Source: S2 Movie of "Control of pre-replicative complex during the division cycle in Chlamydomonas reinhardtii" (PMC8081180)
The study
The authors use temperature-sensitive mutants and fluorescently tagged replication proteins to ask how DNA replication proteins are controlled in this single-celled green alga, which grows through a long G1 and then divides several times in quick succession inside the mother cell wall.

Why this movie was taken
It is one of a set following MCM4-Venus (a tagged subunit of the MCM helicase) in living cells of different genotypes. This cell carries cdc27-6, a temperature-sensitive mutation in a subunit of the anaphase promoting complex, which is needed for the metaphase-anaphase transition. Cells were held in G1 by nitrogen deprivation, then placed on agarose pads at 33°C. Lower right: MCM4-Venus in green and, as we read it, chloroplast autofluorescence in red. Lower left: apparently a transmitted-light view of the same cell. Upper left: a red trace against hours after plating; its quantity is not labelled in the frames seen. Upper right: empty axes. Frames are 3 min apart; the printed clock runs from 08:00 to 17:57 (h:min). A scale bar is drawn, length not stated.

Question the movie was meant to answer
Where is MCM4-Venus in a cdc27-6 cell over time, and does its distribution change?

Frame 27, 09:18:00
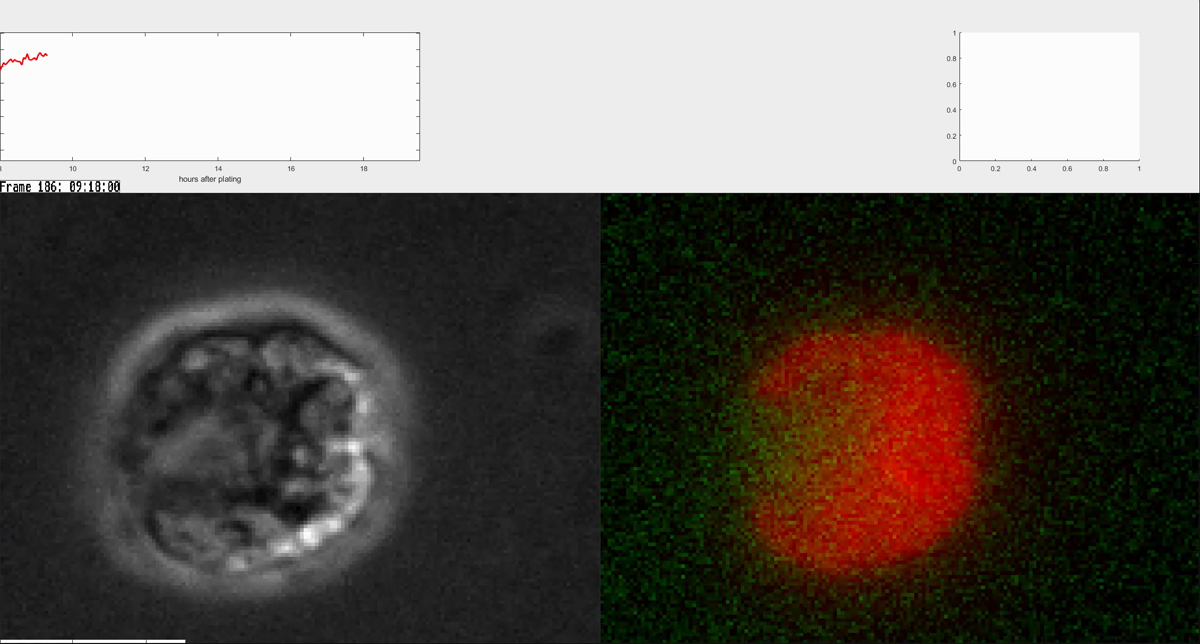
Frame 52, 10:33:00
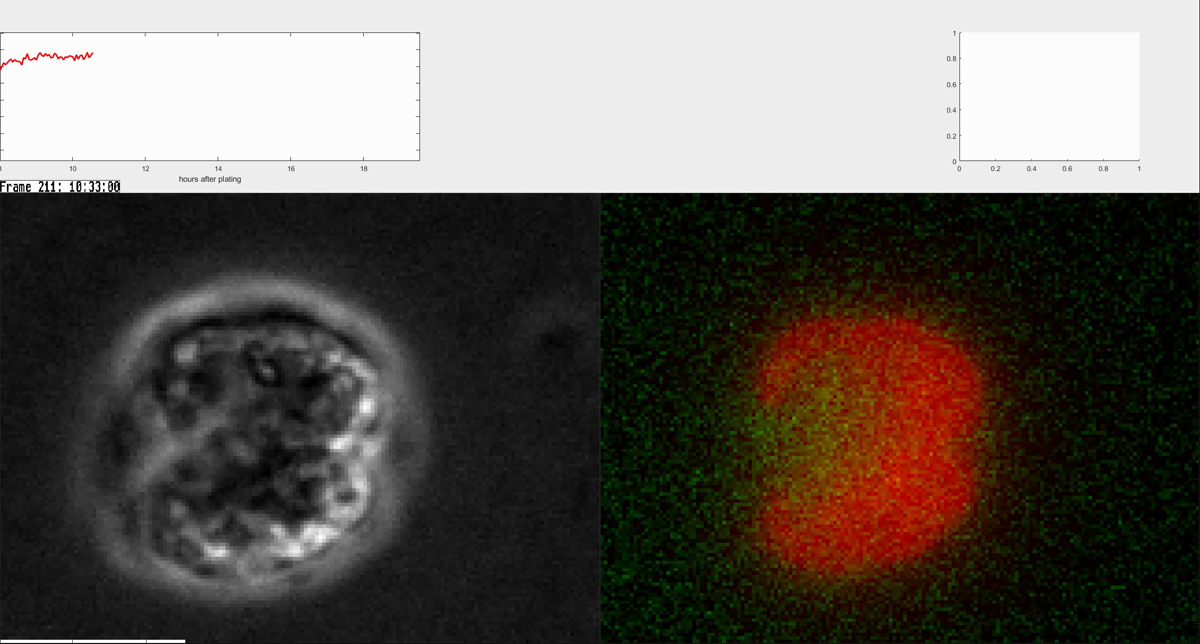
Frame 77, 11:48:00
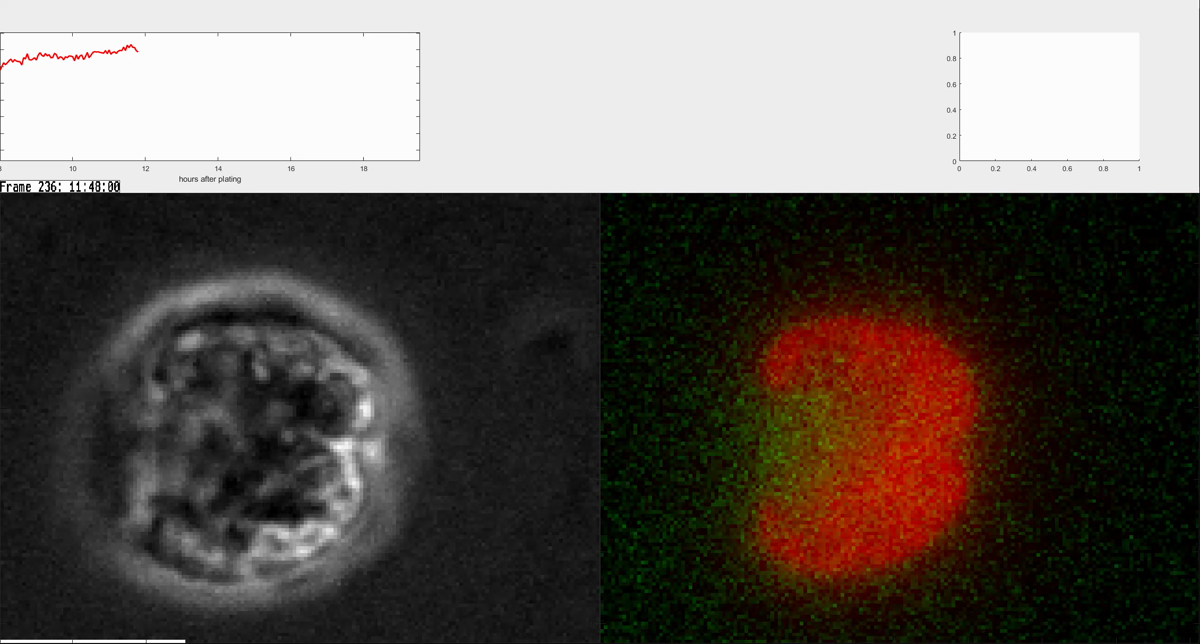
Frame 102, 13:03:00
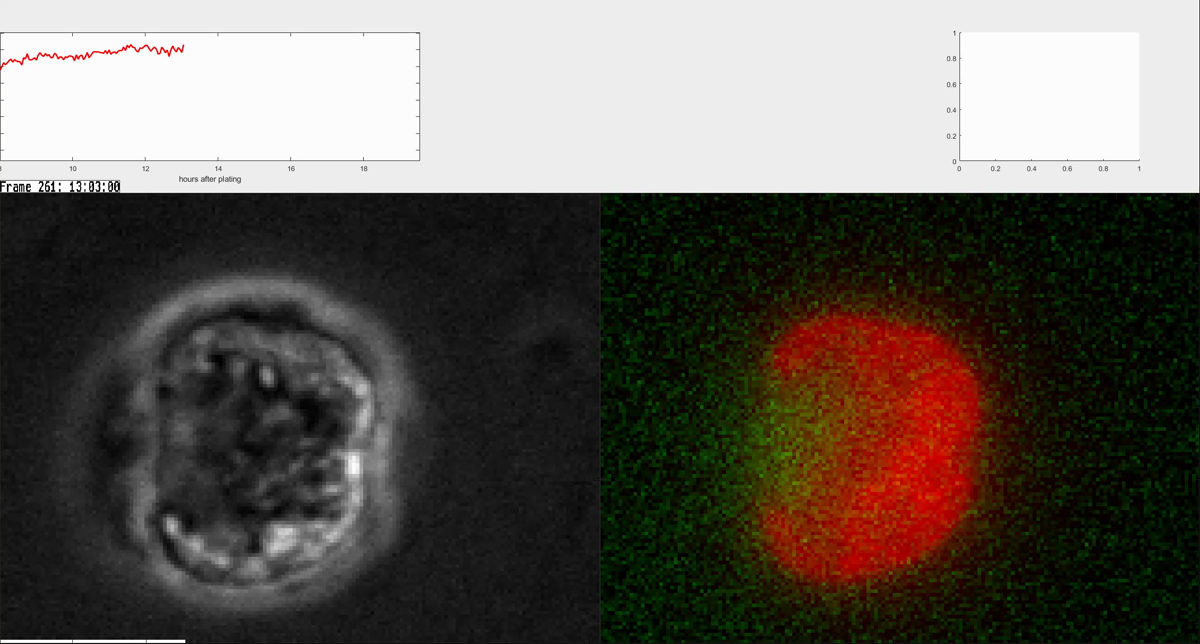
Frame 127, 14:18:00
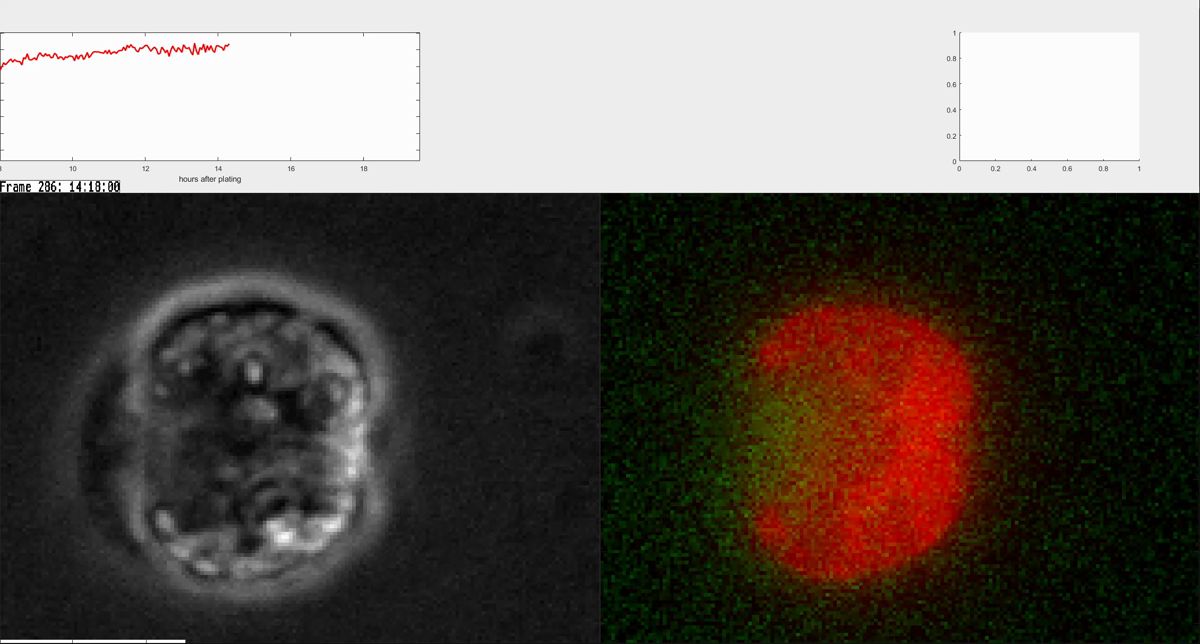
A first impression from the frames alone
MCM4 leaves its compact pool once, within about one frame interval, and never returns in over nine hours. Seen: the MCM4-Venus patch is compact at 08:39-08:42 and a haze by 08:45. No patch re-forms by 17:57, and the notes' summed signal does not fall. Established: in wild type, MCM4 leaves nuclei only briefly at each mitosis. Inference: release behaves like a switch that does not need full APC function, while return does. The companion Ble-GFP movie also shows lasting dispersal, so the cause may be a general loss of nuclear retention or import rather than MCM-specific export. The new question is whether the nuclear barrier stays open for hours in an APC arrest.

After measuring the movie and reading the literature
Helicase protein leaves the nucleus, stays out
In one filmed alga cell carrying a mutation that stops it in mid-mitosis, a DNA-copying protein spilled out of its compact nuclear spot within about three minutes and did not gather again for over nine hours, which is what the source paper itself reports.

In the single MCM4-Venus cdc27-6 cell filmed, the protein sits in a compact patch where the chloroplast leaves room for the nucleus. Between 08:42 and 08:45 (frames 15 to 16) the patch becomes a broad haze: its half-maximum radius goes from 43 to 62 px. In none of the 185 frames from then on does its concentration return to the earlier range, with either of two background estimates. Spreading continues for about 20 minutes. The first reader's observation is correct.

It is not an imaging fault. Chloroplast edges stay equally sharp, the cell barely moves, no frames repeat, and summed green rises rather than falls. Frame 17 is one dim green frame that does not affect the ratio. The same approach detects the one-frame loss and return in wild type.

The mechanism cannot be tested here: nothing marks the envelope, pores, spindle or DNA, and the arrest is never lifted. What the other movies allow is comparison, one cell each. Wild-type cells lose and regain MCM4 (S1) or Ble-GFP (S5, frames 76 and 89-90) within one or two frames. The cdk and cycb cells keep a compact pool, apart from two dips in S4. Ble-GFP, unrelated to replication, also disperses lastingly in cdc27-6. That case is less clean: the spot is saturated beforehand, dispersal takes about three frames, and total green later falls by about a third.

The best explanation, inferred, is that the nucleus becomes leaky at metaphase and that a cell held there cannot leave that state. The reader's claim that release does not need full APC function while return does holds in a narrow genetic sense, but the mutation holds the cell in metaphase, so return may need mitotic exit in general. An open barrier and failed import are not separated, as Ble-GFP would respond to both. 'Switch' only means faster than the 3-minute sampling.

The source paper already says all this. It reports delocalization stable for many hours in cdc27-6, citing this movie, against about 3 minutes in wild type. Fig 6D shows the cell every two hours, Fig 5B shows dispersed MCM6 with spindles, Fig 7B diffuse CDC6, and Fig 10 a dotted mitotic nucleus. The authors conclude a general loss of nuclear integrity, perhaps through polar fenestrae. Mitotic leakage of an NLS reporter is known in Dictyostelium (PMC10216430).

The finding is real in this cell and already published. All that is added is a per-frame trace; an envelope marker with an import reporter is the missing test.

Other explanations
1. MCM-specific, CDK-driven export. For: a kept pool in the cdk and cycb movies and high CDK activity in cdc27-6 according to the paper. Against: Ble-GFP disperses too. About 0.07 as the main cause.
2. Failed nuclear import with an intact envelope. For: no envelope marker; Ble-GFP would respond in the same way; S6 takes about 3 frames. Against: the one-interval loss in S2, though a fast exit without import is possible. About 0.1. Not separable here.
3. Focus change, drift, bleaching or display scaling. Against: steady red edge, small centroid shift, no fall in green, gain-independent ratio. Below 0.02.
4. Compact pool outside the imaged plane. Against: it would have to stay hidden for 185 frames; no z-stack excludes it. About 0.02.
5. Cell sickness. For: the haze widens further after about frame 168, and S6 loses signal late. Against as the cause of release: S2 green and red persist to 17:57. About 0.03.

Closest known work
Nearest, opened in passages: PMC8081180 (source): same cell, same result, same general-leak reading. Left over: only a per-frame trace and release time, which is detail and not a new finding. PMC9448001 (opened, passages): cdc27-6 gives a tight first-cycle arrest with raised CYCB1 and kinase; the passages returned do not treat nuclear leakage in the arrest. PMC10216430 (opened, passages): an NLS-TdTomato marker tracks nuclear permeability in Dictyostelium mitosis and integrity is restored; different organism, no APC block. Not opened, abstracts only: PMC8834467 and PMC8932920 (pore disassembly and fenestrae in Dictyostelium); PMC6706241 (failure to degrade B-type cyclins in anaphase prevents mitotic exit in fly and human cells).

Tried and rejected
Defocus, drift, duplicated frames and gain change: tested and rejected. Bleaching or degradation in S2: rejected, since green does not fall. Re-forming pool: searched in frames 16-200 with two background estimates, 0 of 185 reach the earlier range. Peak brightness rises from about 55 to 75-80 by frame 81, but total rises with it and the concentrated share stays near 0.10, so this is not recovery. Measurements that went against a tidy story: later maximum is 2.02, not 1.93, with the second background; S6 total falls by about a third, it is saturated before release, disperses over about 3 frames, and its smallest later radius (49.4 px) overlaps the earlier maximum (52.2 px); S4 dips below 1.93 in 2 frames; S1 also reaches 2.0 or below at its loss and only 2.3-3 just after, since several nuclei share the field; in S5 the ratio is not usable (median 2.1, large saturated nuclei), so its losses at frames 76 and 89-90 are read from images. The top-2800-px share fails early in S3, where there is almost no green.

